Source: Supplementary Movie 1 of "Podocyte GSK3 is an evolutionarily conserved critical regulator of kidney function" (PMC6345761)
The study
The authors remove or inhibit GSK3 (two isoforms, alpha and beta) in podocytes, the filtration-barrier cells of the kidney glomerulus, in mice and in culture, and in the equivalent Drosophila nephrocytes, and ask what the enzyme does there.

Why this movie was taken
It is live imaging that accompanies a protein survey of a mouse podocyte line. The line is conditionally immortalised (temperature-sensitive SV40 antigen), grown at 33 °C and then shifted to 37 °C to differentiate. Both GSK3 genes are floxed and are deleted with a lentivirus carrying Cre. The text cites Movies 1 and 2 together for the knockout cells; the caption does not say whether this file is knockout or control, so knockout is likely but unconfirmed. Phase contrast, no fluorescent marker, single panel, IncuCyte ZOOM system, filmed 5–7 days after virus. The printed clock runs from day 0, 0:00 to day 2, 16:00, about one frame per hour. Field 0.48 x 0.31 mm; scale bar 100 µm.

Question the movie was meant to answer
How do individual podocytes behave over this period, in shape, nuclei, number and fate?

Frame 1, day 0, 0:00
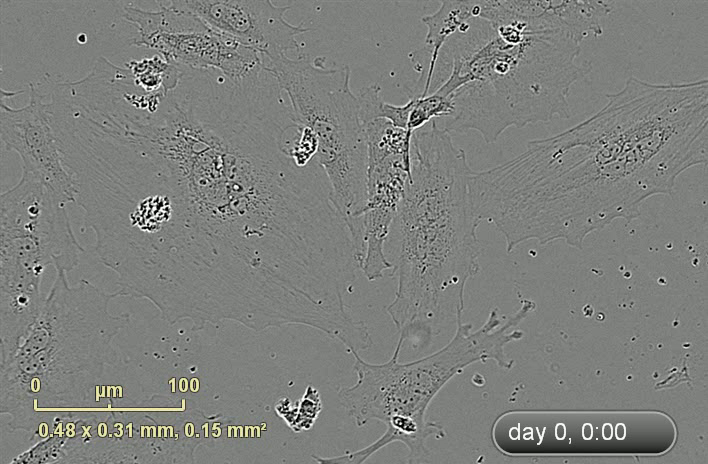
Podocytes are normally post-mitotic cells whose actin-supported foot processes interlock around glomerular capillaries, with slit diaphragms between them completing the filter. In this line, the shift to 37 °C inactivates the SV40 antigen, so the cells should leave the cycle, enlarge and differentiate. GSK3 is a kinase active at rest that restrains growth signals such as β-catenin and also acts on microtubules and the mitotic spindle. Deleting both isoforms asks whether podocytes need it to stay quiescent, keep their shape and survive; this film probably shows knockout cells.

At the start, the podocytes are sparse, strongly spread and very unequal in size, with bare substrate between them. The largest, about 200 µm across, has a thin lamella with fine parallel striations, probably actin stress fibres, around a granular, vesicle-rich centre. That centre holds several rounded outlines with nucleolus-like bodies, so it may have more than one nucleus or a lobed one, but phase contrast alone does not settle this. Neighbours are narrower, and one extends a branched process. Bright, granular clumps on and between the cells are probably remains of dead cells, suggesting earlier loss, though viral toxicity could also cause it. No cell is clearly rounded up for mitosis.

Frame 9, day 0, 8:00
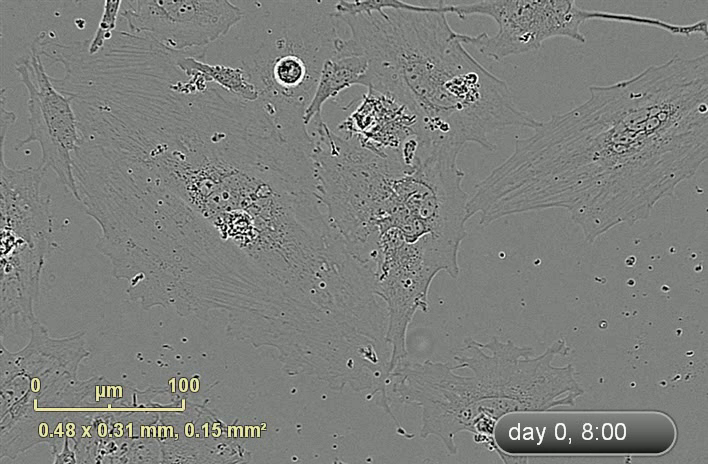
The podocytes are behaving in two ways: the giants hold their ground, while smaller neighbours crawl, change shape and in places collapse. The two largest cells stay flat and striated, consistent with stable stress fibres and adhesions. A granular clump on the biggest travels from its outer lamella to the nucleus, mostly in the first four hours, then stays. Rearward actin flow probably carries it inward; the cell may be engulfing a dead neighbour, but phase contrast cannot show whether it is inside. A compact, branched cell crawls about 55 µm onto the central podocyte in the first two hours.

Between the giants, a cell still spread at 5:00 is a rounded, granular body by 6:00 and a smooth, refractile sphere by 8:00. That could be mitotic entry or detachment before death; no chromosome plate is clear. Beside it, a spread cell gives way to a ragged, granular mass, probably dying.

One free clump elongates by 1:00 and is compact again by 2:00 before leaving view, so some clumps I called remains may be shrunken living cells. No completed division is visible.

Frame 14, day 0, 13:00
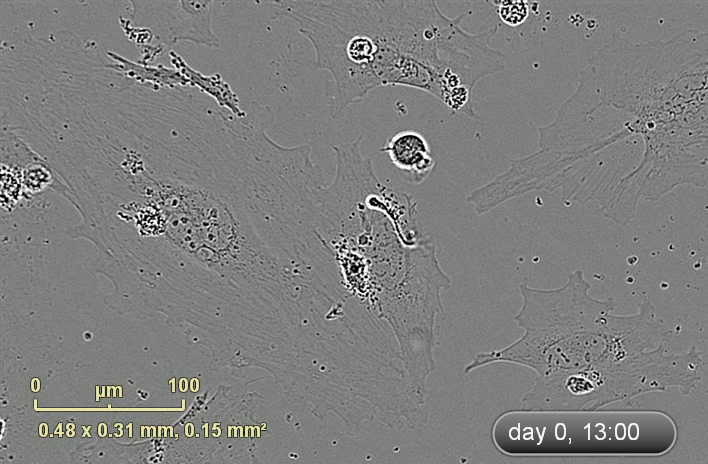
Cell loss is now overtaking ordinary crawling, and the collapses are abrupt. The podocyte with long processes is a spiky, granular mass by 9:00, its adhesions probably failing, then rounds up. A cell beside the central one, still spread and branched at 11:00, is a granular clump by 12:00. Contraction and surface blebbing suggest apoptosis, though no death marker confirms it.

The earlier refractile sphere stays round beyond five hours, shrinks, turns grainy and drifts without dividing, favouring death over normal mitosis; prolonged mitotic arrest is not excluded. The ragged mass I called dying was probably misread: by 9:00 a spread cell occupies its place, carrying a compact clump. That cell rounds between 12:00 and 13:00, again leaving mitosis or death open.

The largest podocyte survives, its nuclear region crowded with nucleolus-like bodies, consistent with polyploidy or several nuclei. The other giant no longer holds its ground: it pulls back part of its lamella, leaving a striated extension, so large cells can still remodel.

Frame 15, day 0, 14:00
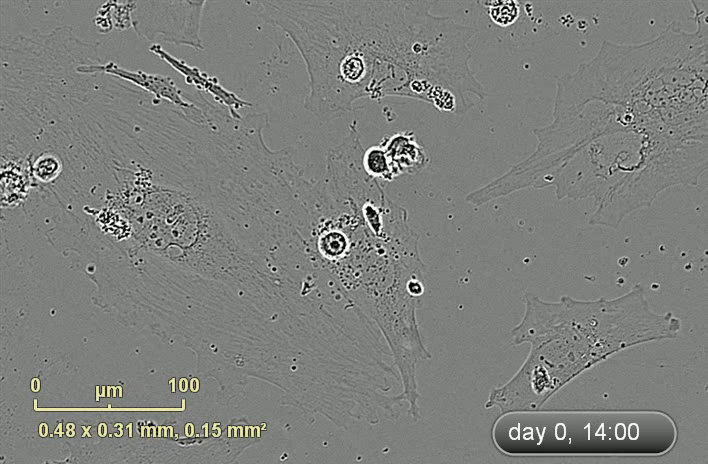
The podocyte that rounded by 13:00 has become two abutting bodies, which fits a cell finishing division as well as one breaking up in death. At 13:00 it was a smooth sphere about 23 µm across; now a smooth sphere of about 16 µm presses against a larger ragged body that includes the clump the cell was carrying. Cells leaving mitosis often bleb, so a ragged surface does not single out apoptosis. The sphere may also be a separate body that met it.

The central podocyte beneath stays spread. A smooth, halo-ringed sphere sits about where its granular clump was, perhaps that clump compacted, while its far end narrows into a tail.

Living cells also remodel quickly. The podocyte below the retracting giant draws in its long process and lower lamella, leaving a taut concave edge, as actomyosin tension between fixed adhesions would produce. The retracting giant keeps its striated extension, but at its base a beaded arc now rings a patch of refilled lamella where a taut border was. This resembles a circular actin ruffle, which in other cells can close to take up fluid (PMC5481797). Two beaded, elongated bodies beside the largest cell have become slender and pointed; one stands where a small triangular cell was flat at 11:00, so it was recently alive.

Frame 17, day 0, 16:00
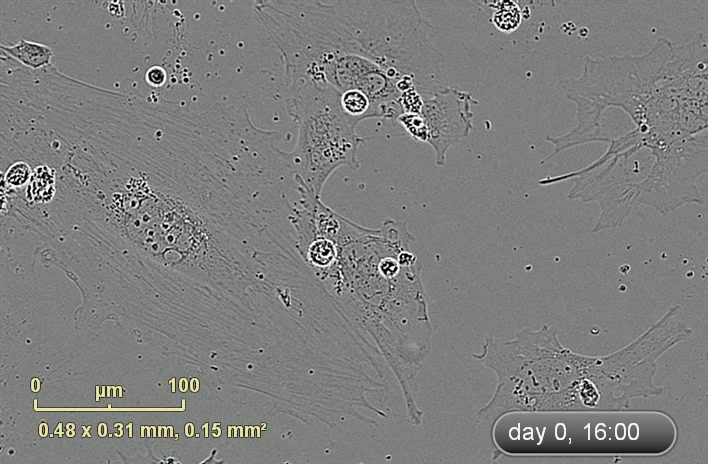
The podocyte that rounded by 13:00 has probably divided. Where the ragged mass and smooth sphere sat at 14:00, two living cells appear by 15:00: one stretched between the central and upper podocytes, the other putting out a lamella while carrying a bright clump. Both are flatter by 16:00. Daughters of other cultured cells likewise rebuild adhesions and spread within an hour or two. No cleavage furrow was caught, so the arrival of a neighbour remains possible. If this is division, at least one cell has escaped quiescence.

Death probably continues alongside: one beaded, slender body, probably the one that was a flat cell at 11:00, becomes a granular clump, then only a sphere and scattered fragments remain nearby. Its partner may be the small spread cell now at the giant's edge.

The largest podocyte's clump moves some 55 µm back out from the nucleus, arguing against engulfment. The other giant draws in its striated extension, which thins and shortens by about 50 µm, while its beaded arc disperses and pale vesicles gather near its base, as closure of a ruffle could leave.

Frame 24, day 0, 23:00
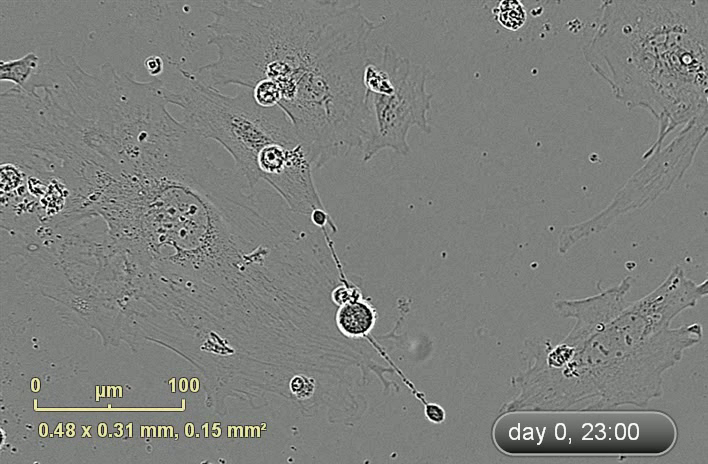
The central podocyte has abruptly let go of the substrate. Still broad at 20:00, it narrows by 21:00, becomes a spindle by 22:00 and is a sphere about 25 µm across by 23:00. Cortical contraction with adhesion loss at its flanks would do this, leaving two taut, beaded retraction fibres anchored by small swellings. The smooth, unblebbed surface and opposed fibres suit mitotic rounding, but an earlier smooth sphere died, so detachment before death stays open.

Both proposed daughters remain alive and spread seven hours on, compatible with division but not proof. One now carries the halo-ringed sphere, shifted some 70 µm from the central cell's edge, so that sphere is probably an adherent corpse.

The largest podocyte's crowded centre rounds between 22:00 and 23:00 into what looks like one broad nucleus, about 45 µm across, with many nucleolus-like bodies. This favours one polyploid nucleus over several; easing stress-fibre tension may explain the rounding.

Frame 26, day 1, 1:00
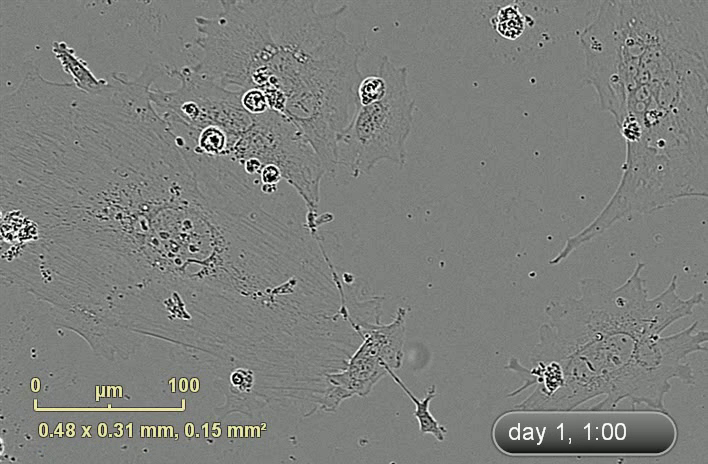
The central podocyte was rounding for mitosis, not detaching to die: by 0:00 it is two similar-sized cells end to end, still pinched together, and by 1:00 both have spread. They lie along the former retraction fibres, which in other cultured cells guide the spindle axis. Each daughter then moves back toward one anchor, taking their centres from about 50 to 150 µm apart in an hour. A beaded strand between them may be leftover retraction fibre or a stretched intercellular bridge, so final abscission is uncertain. The far anchor, still tethered to the lower daughter, sprouts short protrusions, as if adhesions are rebuilding there too.

Division makes the similar 14:00–16:00 event more credible. At least one podocyte is therefore cycling at 37 °C and can split into two. If this is the knockout, GSK3 loss did not block its division, though incomplete deletion is possible and chromosome segregation is not visible.

The retracting giant now refills lamella beside its striated extension. The largest podocyte remains undivided.

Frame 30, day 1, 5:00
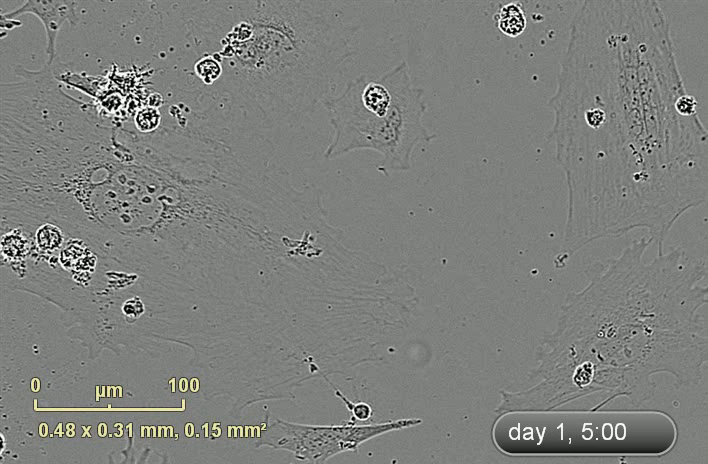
The two daughters of the central podocyte now meet different fates. Their link breaks first: by 2:00 the upper end of the beaded strand is free, and it recoils and shortens toward the lower daughter, so the two are fully separate. That daughter pulls itself to its far anchor, spans it by 3:00 and is a spread spindle by 5:00, a stub and small sphere left beside it.

The upper daughter has flattened against the podocyte carrying the halo-ringed sphere, so closely that no border can be traced, and the pair collapses together. By 3:00 one is a rounded, granular body among corpses and the other a contracted sheet beside it; at 4:00 they form one ragged clump, and at 5:00 a spiky one against the slender cell, with no separate spread cell left. Failed adhesion and death of both are likely, though which cell is which cannot be followed and ragged cells have re-spread here before.

The retracting giant has re-spread, its extension absorbed into a broad sheet with long parallel striations, presumably stress fibres re-forming under tension. The largest podocyte's round nucleus shifts about 40 µm with its striated body intact; small rounded outlines beside it could be micronuclei or vacuoles.

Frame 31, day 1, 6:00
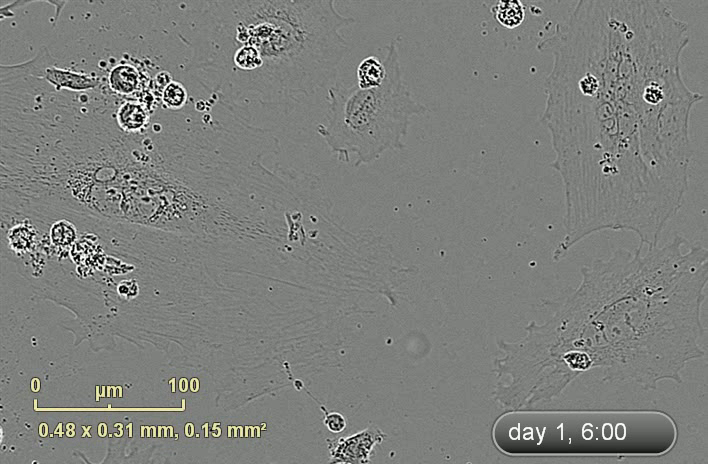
The upper daughter and the podocyte it lay against are probably now both in late death: their spiky mass has gone, no spread cell has emerged from it, and smooth spheres with dark droplets scattered around them remain. Some spheres are corpses the pair already carried and at least one is probably a condensed cell body; the other cell may have fragmented. Renewed mitosis so soon after division is unlikely. If the lost neighbour came from the 14:00–16:00 division, each presumed division has now lost a daughter. The slender neighbour is separate, compact and refractile, so it seems to be contracting too. The lower daughter also contracts, its roughly 110 µm spindle reduced to a granular body about 40 µm across at the field edge, so part may be out of view; its fate is open.

The largest podocyte's round nucleus becomes elongated and creased along the cell's fibres. Renewed actomyosin compression could fold one polyploid nucleus, but abutting nuclei are possible again, so my single-nucleus reading was too firm. The smooth outline beside it lacks nucleoli, favouring a vacuole.

The other giant pushes out its formerly straight flank while its lower edge becomes a taut arc, so protrusion and tension coexist.

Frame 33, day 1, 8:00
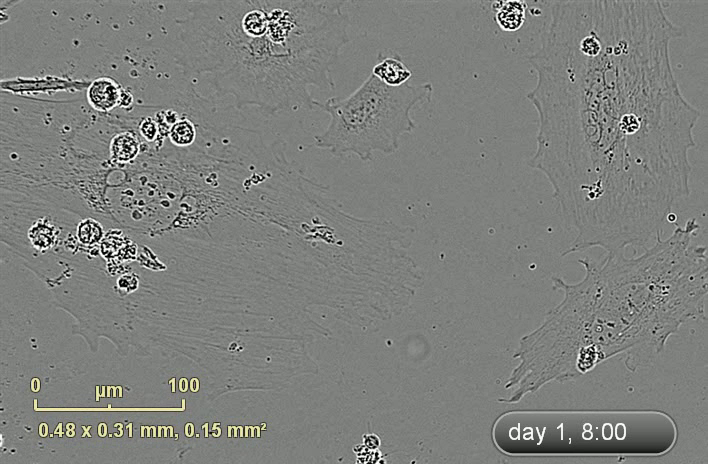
The largest podocyte's nucleus deforms reversibly. The crease seen at 6:00 is gone by 7:00, and through 8:00 one broad outline again encloses about ten nucleolus-like bodies. This restores support for a single, probably polyploid nucleus squeezed for a time by actomyosin; tightly abutting nuclei are now less likely. The smooth compartment still presses against its edge without nucleoli, as a vacuole would.

Contraction alone is proving a poor predictor of death. The slender neighbour re-extends to beyond 60 µm, so the collapse I suspected at 6:00 was temporary. The small podocyte carrying a clump narrows at 7:00, then re-spreads by 8:00 with the clump at its trailing corner. The upper podocyte's centre likewise becomes compact and refractile, then flattens without dividing.

The lower daughter fares differently: its beaded tether disappears, blebs border it at 7:00, and only a small granular cluster remains by 8:00. Death is plausible, but it may have left the field.

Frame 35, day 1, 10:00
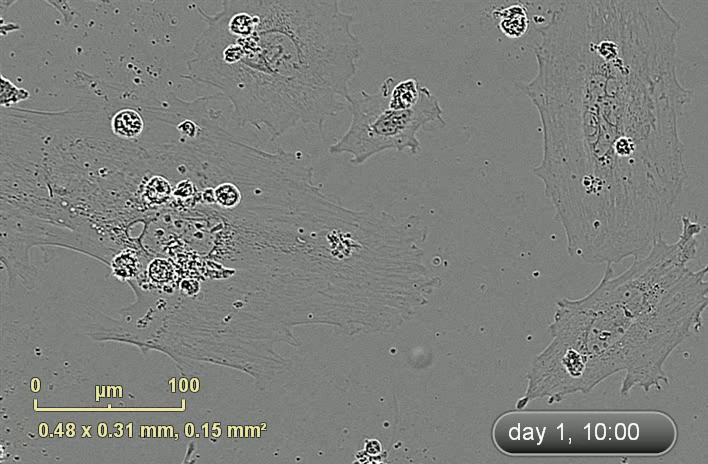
The largest podocyte is now changing shape as a whole, pulling in its lower-left lamella while its far end creeps outward. By 10:00 a taut concave edge has replaced that sheet, leaving an anchored extension, as actomyosin tension between surviving adhesions would do. Its nucleus shifts about 35–40 µm in the same direction, with the smooth compartment attached. Corpses above and below follow and draw closer to it, whereas the distant clump moves less, so internal flow or contraction toward the nucleus probably adds to whole-cell movement.

The nucleus is creased again by 9:00, with two rounded outlines side by side. I discounted abutting nuclei too readily at 8:00; a lobed polyploid nucleus or a binucleate cell both remain possible.

The upper podocyte shrinks to a star shape with taut processes at 9:00, then spreads broadly by 10:00, revealing one oval nucleus. The slender neighbour is compact again at the field edge, its fate still open. No cell divides.

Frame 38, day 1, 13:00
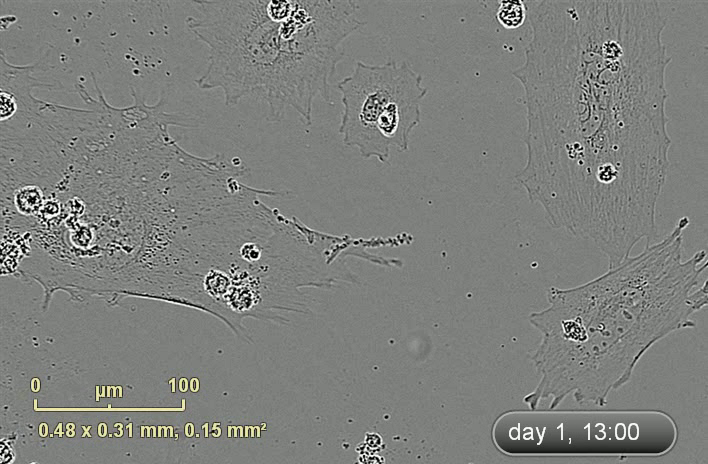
The largest podocyte reverses direction: it withdraws the lamella that had been creeping outward and refills the side it had just vacated. Through 12:00 its striated end still holds, but by 13:00 that end narrows into beaded retraction fibres, and the lower lamella becomes a taut arc. Actomyosin tension probably outlasts adhesion there, while short protrusions rebuild attachment along the opposite upper margin. A gap opens to the upper podocyte; contact-induced repulsion is possible but untested.

Its nucleus travels about 45 µm back, mainly after 11:00, and at 12:00 again shows one broad outline with many nucleoli. The crease noted at 10:00 was therefore reversible, favouring one deformable, probably polyploid nucleus. Corpses part around it, some moving with it and others the opposite way, which fits cargo on the surface better than engulfed bodies.

The small clump-bearing podocyte loses its elongated form and spreads almost radially, with protrusions all round and its clump now beside the nucleus. No division or death is evident.

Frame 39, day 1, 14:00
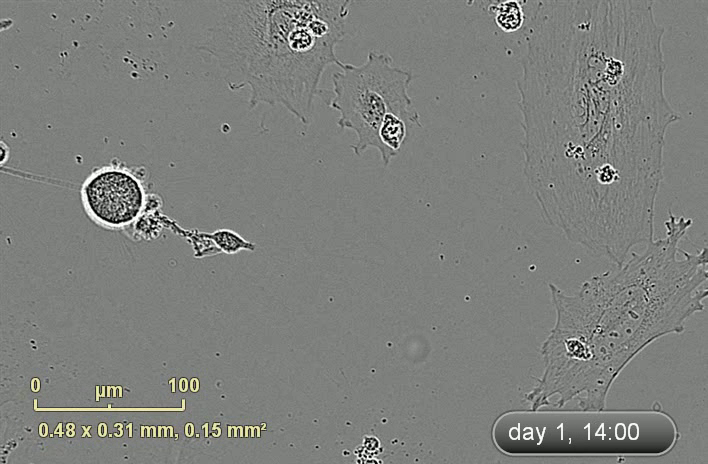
The largest podocyte has given up its spread form within an hour, contracting from a sheet that filled much of this side of the field to a refractile sphere about 40 µm across. Cortical actomyosin tension and adhesion release would do this, so the retraction at 13:00 was probably the start of rounding rather than a change of migration direction. A straight retraction fibre and a beaded strand remain on opposite sides, much like the central podocyte before it divided, favouring mitotic entry. Small blebs or debris on its rim keep detachment before death open.

Its nuclear outline and nucleoli are no longer visible, as envelope breakdown would cause, though the sphere's thickness could hide them. Its volume is roughly four times that of the earlier 25 µm mitotic sphere, consistent with polyploidy. Of the many corpses it carried at 13:00, only a few blurred bodies lie beside it and one sits at the field edge; the rest are probably above or behind the thick sphere or out of view, so this frame does not show whether they are outside. The spindle-shaped body on the strand could be a small living cell or a cytoplasmic remnant.

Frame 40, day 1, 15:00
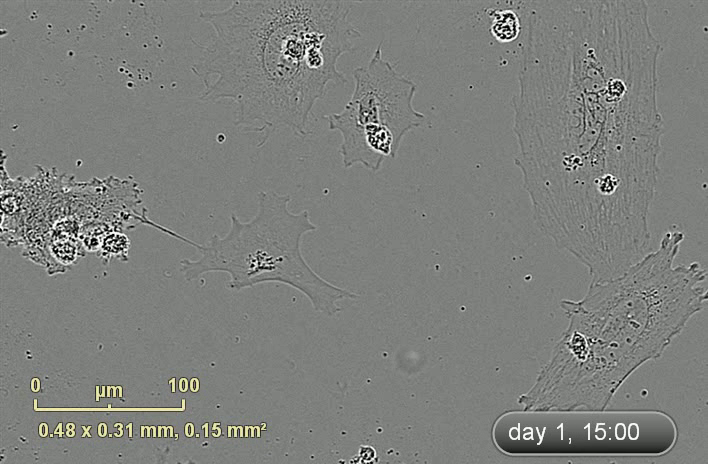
The largest podocyte's rounding was brief: within an hour its sphere has become a broad, granular sheet with short protrusions all round, so it has re-attached rather than simply detached to die. It spreads mainly toward its former straight retraction fibre and past the field edge, as cells leaving mitosis do, with the corpses carried along. Two comparable daughters are not visible. It could have divided with one daughter outside the field, failed cytokinesis and stayed polyploid, or contracted without entering mitosis; no nucleus can be made out yet.

The small spindle-shaped body on the beaded strand was living material, now a very thin sheet about 110 µm long with concave edges and a granular centre. A taut strand still joins it to the granular sheet. No nucleus is clear, so it may be an anucleate fragment torn from the giant's retracting end; a small cell or a very unequal daughter remains possible.

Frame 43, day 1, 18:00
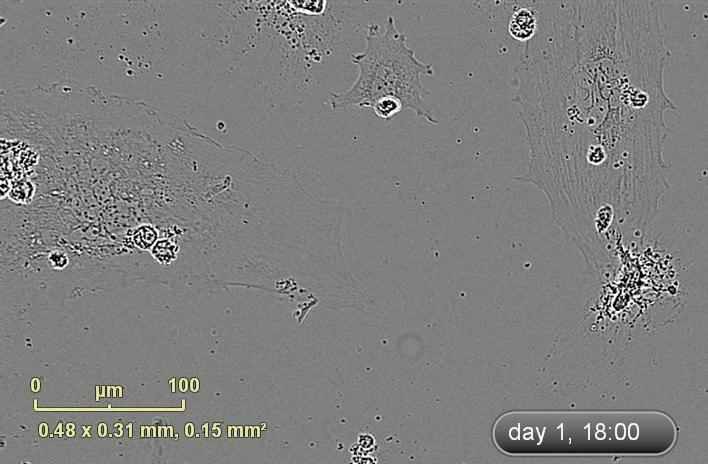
The largest podocyte recovers its giant, flat form, while two neighbours collapse. The strand joining it to the thin sheet widens by 16:00, and by 17:00 the two are one continuous lamella with no clear boundary between them. The sheet was therefore probably never torn off, as I suggested at 15:00, but stayed connected and was refilled as the cell re-spread. Overlap of two cells, or a failed division whose bridge reopened, remains possible. Scattered dark granules occupy the cell's centre, but no nuclear outline is clear, so whether it passed through mitosis is unresolved.

The podocyte below the other giant, still broad at 15:00, is a blebbing mass by 16:00, then branched, beaded debris that does not re-spread by 18:00, favouring death. The upper podocyte, flat until 16:00, contracts to the field edge by 17:00, leaving beaded retraction fibres; part lies out of view, so its fate is open. The other giant and the small clump-bearing cell stay attached.

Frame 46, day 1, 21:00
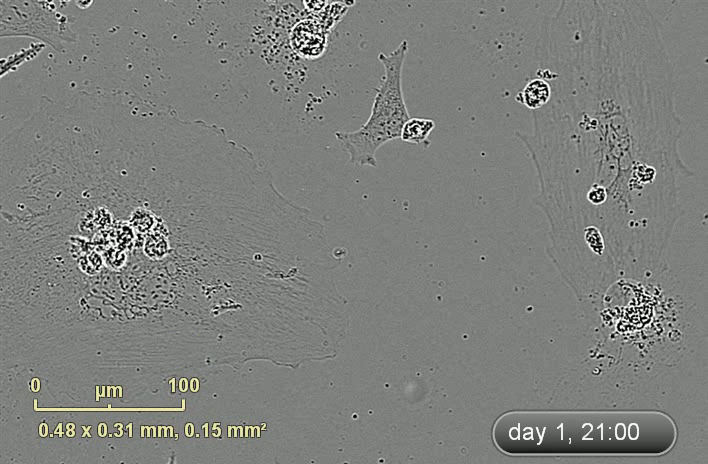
The largest podocyte is rebuilding its giant sheet and sweeping attached cargo inward. Its lower lamella advances beyond the former edge, and fine striations return, probably stress fibres regaining tension. The two groups of corpses, some 100 µm apart at 18:00, meet by 20:00, mostly in the last hour, and form one cluster beside the granular centre. Debris near the lower margin also moves inward, by about 50–60 µm, as rearward actin flow beneath surface-bound material would produce. No clear nuclear outline has reappeared, so its passage through mitosis remains unresolved. A faint ring in its lamella at 19:00 may be a circular actin ruffle.

The upper podocyte has probably died. A whole-field shift after 20:00 brings its site into view, and where it collapsed there is only a granular sphere and clump in a halo of scattered debris, with no lamella. Below the other giant, the collapsed podocyte's branched remains compact around a rounded core, with a smooth, pale bubble beside it by 21:00. Continued failure to spread strengthens death; the bubble could be late membrane swelling. The small podocyte remains alive, replacing its radial protrusions with a concave, elongated body while the clump shifts to its flank. No division is visible.

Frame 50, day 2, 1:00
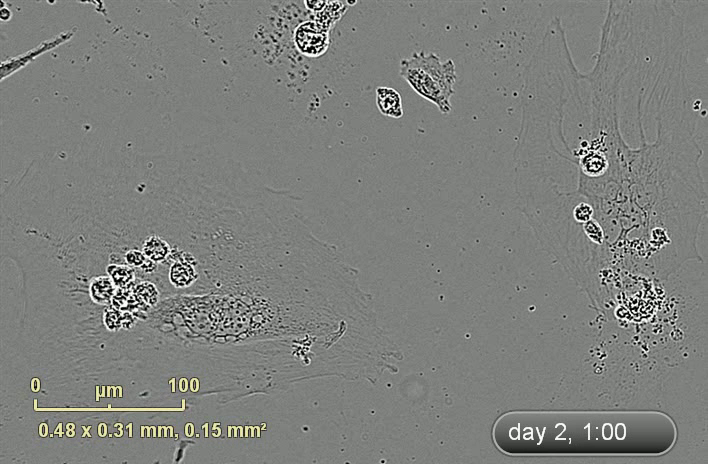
The largest podocyte's nucleus is readable again, and it looks changed. By 22:00 its granular centre has shifted about 50 µm away from the corpse cluster and shows many small nucleolus-like bodies, where before the 14:00 rounding there were about a dozen larger ones in one outline. Nucleoli dissolve in mitosis and re-form small and numerous, so this favours a mitosis that failed to yield two cells over simple contraction, though the cell could have changed in other ways while its nucleus was hidden. From 22:00 several pale, nucleolus-free compartments scallop the edge. They could be micronuclei, but the smooth compartment beside this nucleus before rounding looked similar, so vacuoles are at least as likely. A faint ring about 80 µm wide crosses the lamella at 23:00 and 0:00 and is gone by 1:00, possibly a circular actin ruffle.

The small podocyte shrinks and drops its clump between 0:00 and 1:00, confirming surface cargo. The other giant hollows its upper lamella into taut arcs, mostly after 0:00, while its nuclear region and corpses shift away from them. The dead podocyte's bubble vanishes by 22:00, perhaps by rupture.

